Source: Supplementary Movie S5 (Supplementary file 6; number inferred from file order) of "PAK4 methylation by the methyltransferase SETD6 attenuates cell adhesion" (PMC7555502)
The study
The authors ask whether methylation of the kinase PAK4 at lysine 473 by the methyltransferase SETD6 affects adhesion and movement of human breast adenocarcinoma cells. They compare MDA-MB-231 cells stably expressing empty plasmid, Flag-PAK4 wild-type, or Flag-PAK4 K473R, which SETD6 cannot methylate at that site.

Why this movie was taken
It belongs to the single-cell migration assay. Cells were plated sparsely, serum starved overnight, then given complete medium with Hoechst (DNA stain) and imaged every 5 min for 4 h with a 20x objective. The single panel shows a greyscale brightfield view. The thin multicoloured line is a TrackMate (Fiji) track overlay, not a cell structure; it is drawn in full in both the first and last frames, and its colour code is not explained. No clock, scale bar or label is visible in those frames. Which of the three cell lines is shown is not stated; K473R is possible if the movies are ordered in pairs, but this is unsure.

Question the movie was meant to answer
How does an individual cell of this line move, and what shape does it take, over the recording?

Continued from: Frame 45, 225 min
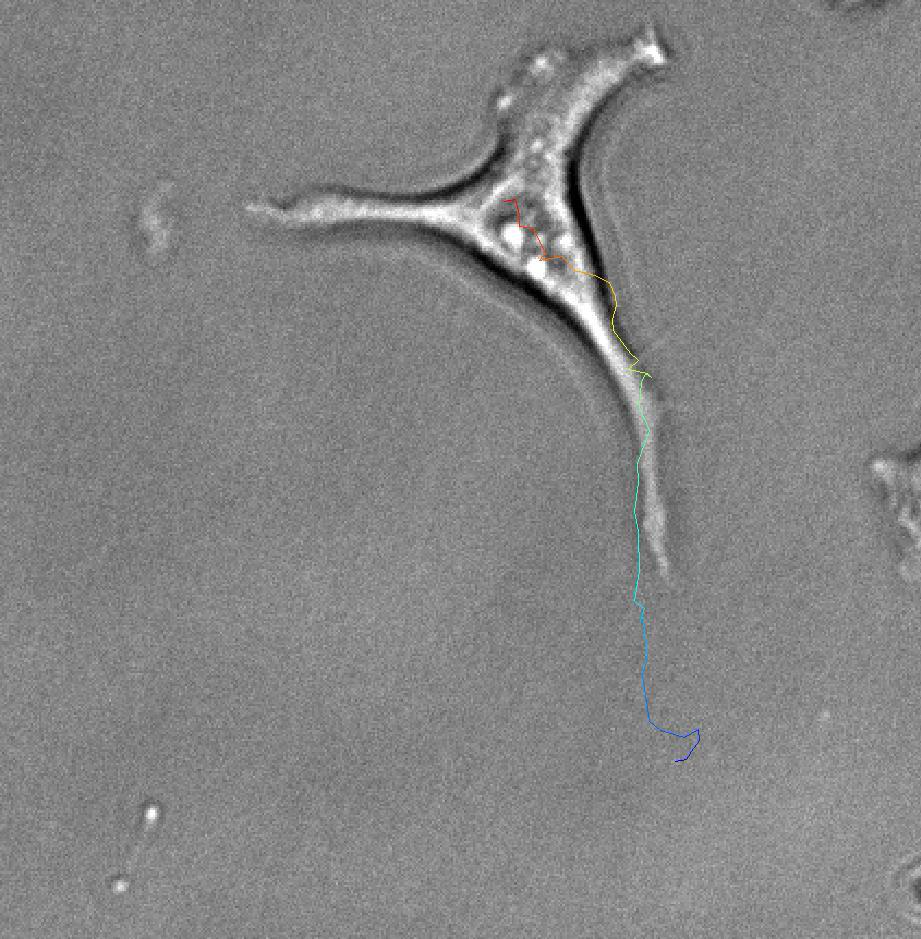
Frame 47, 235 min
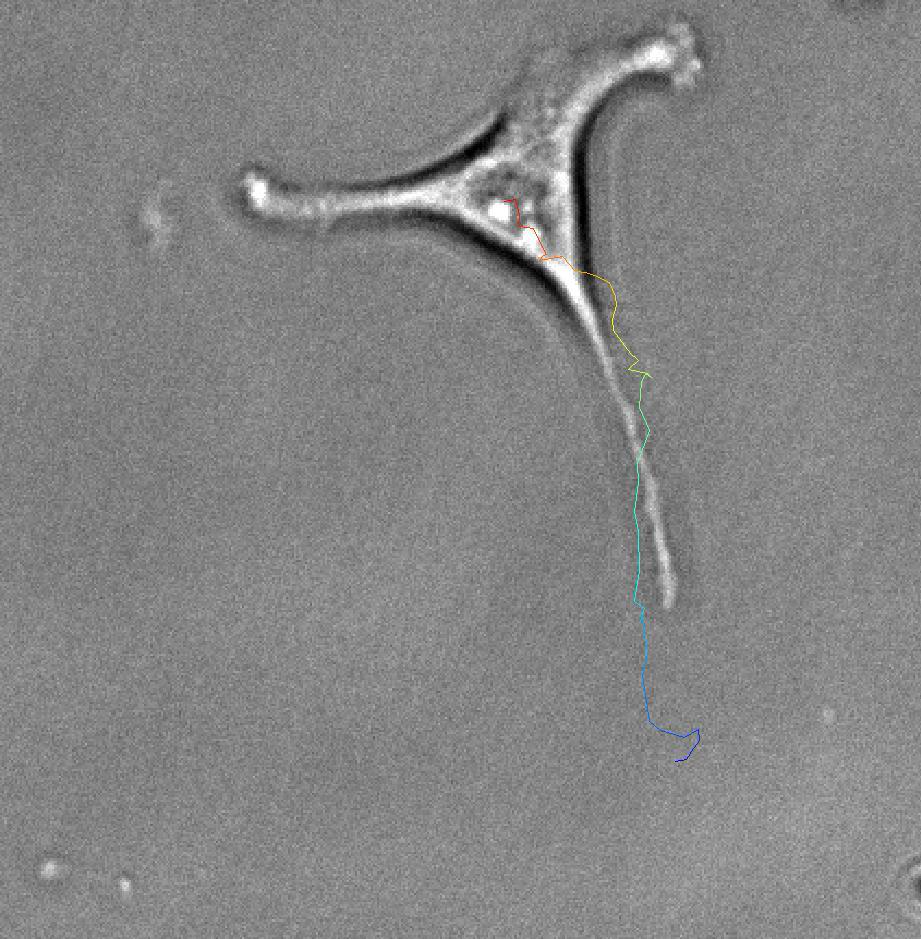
The cell starts another tail-draining phase while its body advances between two arms that remain in contention. The tail tip creeps slightly farther backward, mostly by 230 min, so it is still extending or refilling even as its stalk thins toward the body. A small side spur at 230 min is gone by 235 min. Tip adhesions probably hold while actomyosin pulls cytoplasm forward; no release is visible. The bright vesicles move forward steadily with negligible drift, more than expected from a balanced three-way pull.

The main arm shifts its activity from inner flank to tip: the flank ruffles fade, leaving thin granular lamella, while the tip spreads into a lobed ruffle and swings outward after 230 min, probably through renewed branched actin. The side arm gathers its tapered process into a compact knob without advancing, perhaps an anchor, though its earlier reversals leave this uncertain.

Near the end of the recording, the cell has travelled far in one general direction despite repeated changes of leader, but one cell cannot reveal the effect of PAK4 methylation.

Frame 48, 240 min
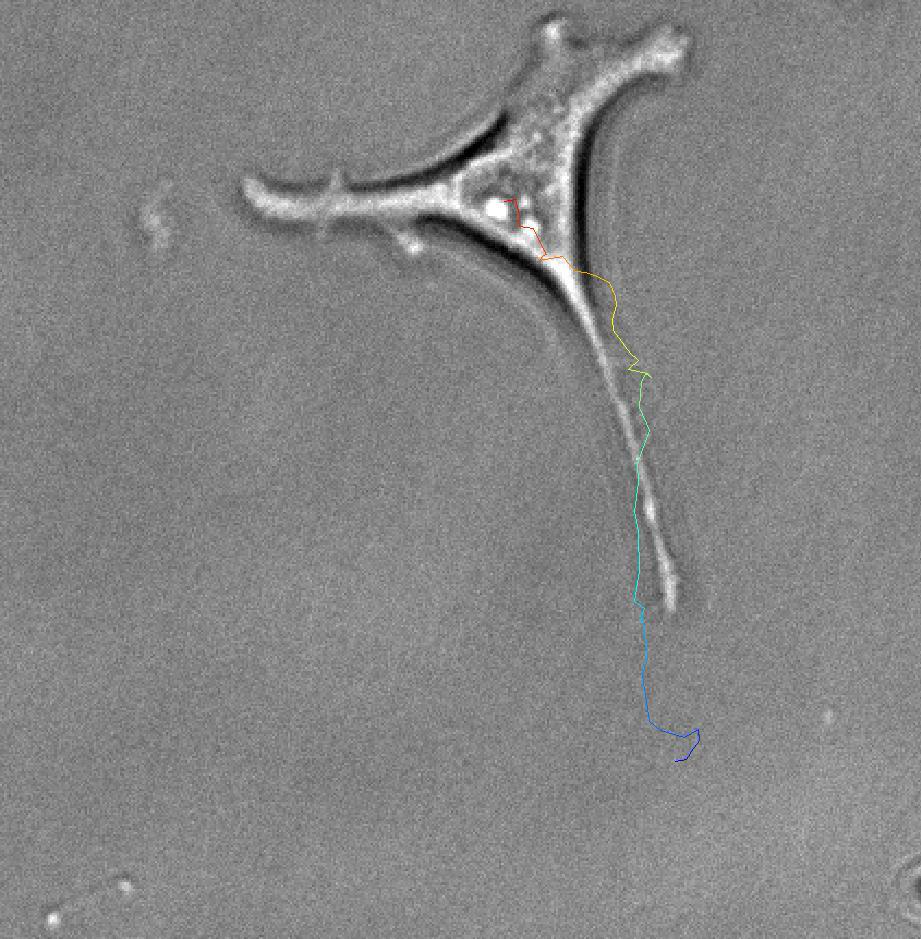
The cell ends the recording still undecided, spreading protrusive activity to new sites while its body nearly stalls. The main front's inner flank restarts: a bright, knobbed ruffle rises at the outer corner of the thin granular lamella, while the arm's lobed tip ruffle shrinks and pulls back slightly. The shift to the tip I described at 235 min was therefore temporary, and branched actin assembly probably alternates between the two sites.

The side arm loses its tip knob and thickens into a smooth rod with its end in place, so it may still be anchored. Its shaft sprouts cross-spurs and a short, knobbed branch, showing that its sides can still protrude.

The tail tip holds while its stalk straightens slightly and beads, consistent with actomyosin tension against persistent adhesion. The bright vesicles barely move, with negligible drift, as expected from balanced pulling. Overall, this cell migrates persistently in one general direction through competing arms and repeated tail regrowth and release; whether PAK4 methylation shapes this needs comparison across lines.

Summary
This breast cancer cell crawls through a repeated cycle: it extends ruffled ends, probably by branched actin assembly, anchors them, draws its body forward by actomyosin contraction and releases its rear. Starting with divided polarity, it turned one arm into a tail, released it between about 15 and 26 min, and became a two-ended spindle led by the other arm. Rear ends kept growing, thinning into tails and letting go (51–77 and 82–117 min).

The body advanced fastest from about 77 to 117 min, when one front dominated, at roughly two and a half times its mean speed afterwards; 15–61 min was about three-quarters as fast. From 128 min the front split, and by 143 min four ends were pulling and the body nearly stalled. It moved again as one rear end drained and then snapped free (148–158 min), but two front arms then exchanged leadership until the end. A long tail formed again after 220 min, and the cell finished three-pointed and almost stationary. No neighbour visibly steered it. Adhesion, contraction and Rac activity are inferred, since none was labelled.

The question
The movie answers this clearly for this cell, but only partly for its line. The cell migrates persistently in one general direction: its net displacement is about 85% of its path length, so detours are small. Field drift, mostly in the first hour, tilts the apparent direction by about 9° but changes the distance by only about 4%.

Shape is changeable: two-armed at 0 min, a spindle at 61 min, club-like with a tail at 117 min, forked at 184 min and three-pointed with a long tail at 240 min. Without a scale bar, absolute speed is unavailable. The PAK4 version is unstated and no comparison is shown, so methylation effects cannot be judged.

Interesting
1. The tail regrows along its old line. By 240 min its tip lies near where the released tail ended at 117 min, and 220–225 min shows rapid lengthening. Retraction fibres or deposited matrix may guide it, although no strand is detectable farther along that line between tails, so any fibre there is too thin for this imaging. The recurrence is clear, the cause uncertain. Membrane labelling, integrin imaging and laser removal of fibres could test this.

2. Protruding ends become tails. Ruffled ends at 51 and 82 min, and the flank club by 153 min, collapse to knobs and drain into rods while their tips largely hold. A local switch from Rac-driven protrusion to contraction on retained adhesions could explain this. In other MDA-MB-231 cells, RhoA–ROCK complexes are densest at the rear and waves of Rho GTPase activity reach it periodically [PMC7380942]. The sequence is well supported, the mechanism a guess. Rac and RhoA sensors with tagged paxillin would test it.

3. The body often slows when several ends compete, at 117–143, 199–214 and 240 min, perhaps because opposing traction cancels. The rule is loose: the three-pointed cell still advanced well at 225–235 min. Confidence is modest from one cell. Traction force microscopy, laser cutting of single arms and end counts across many cells could test it.

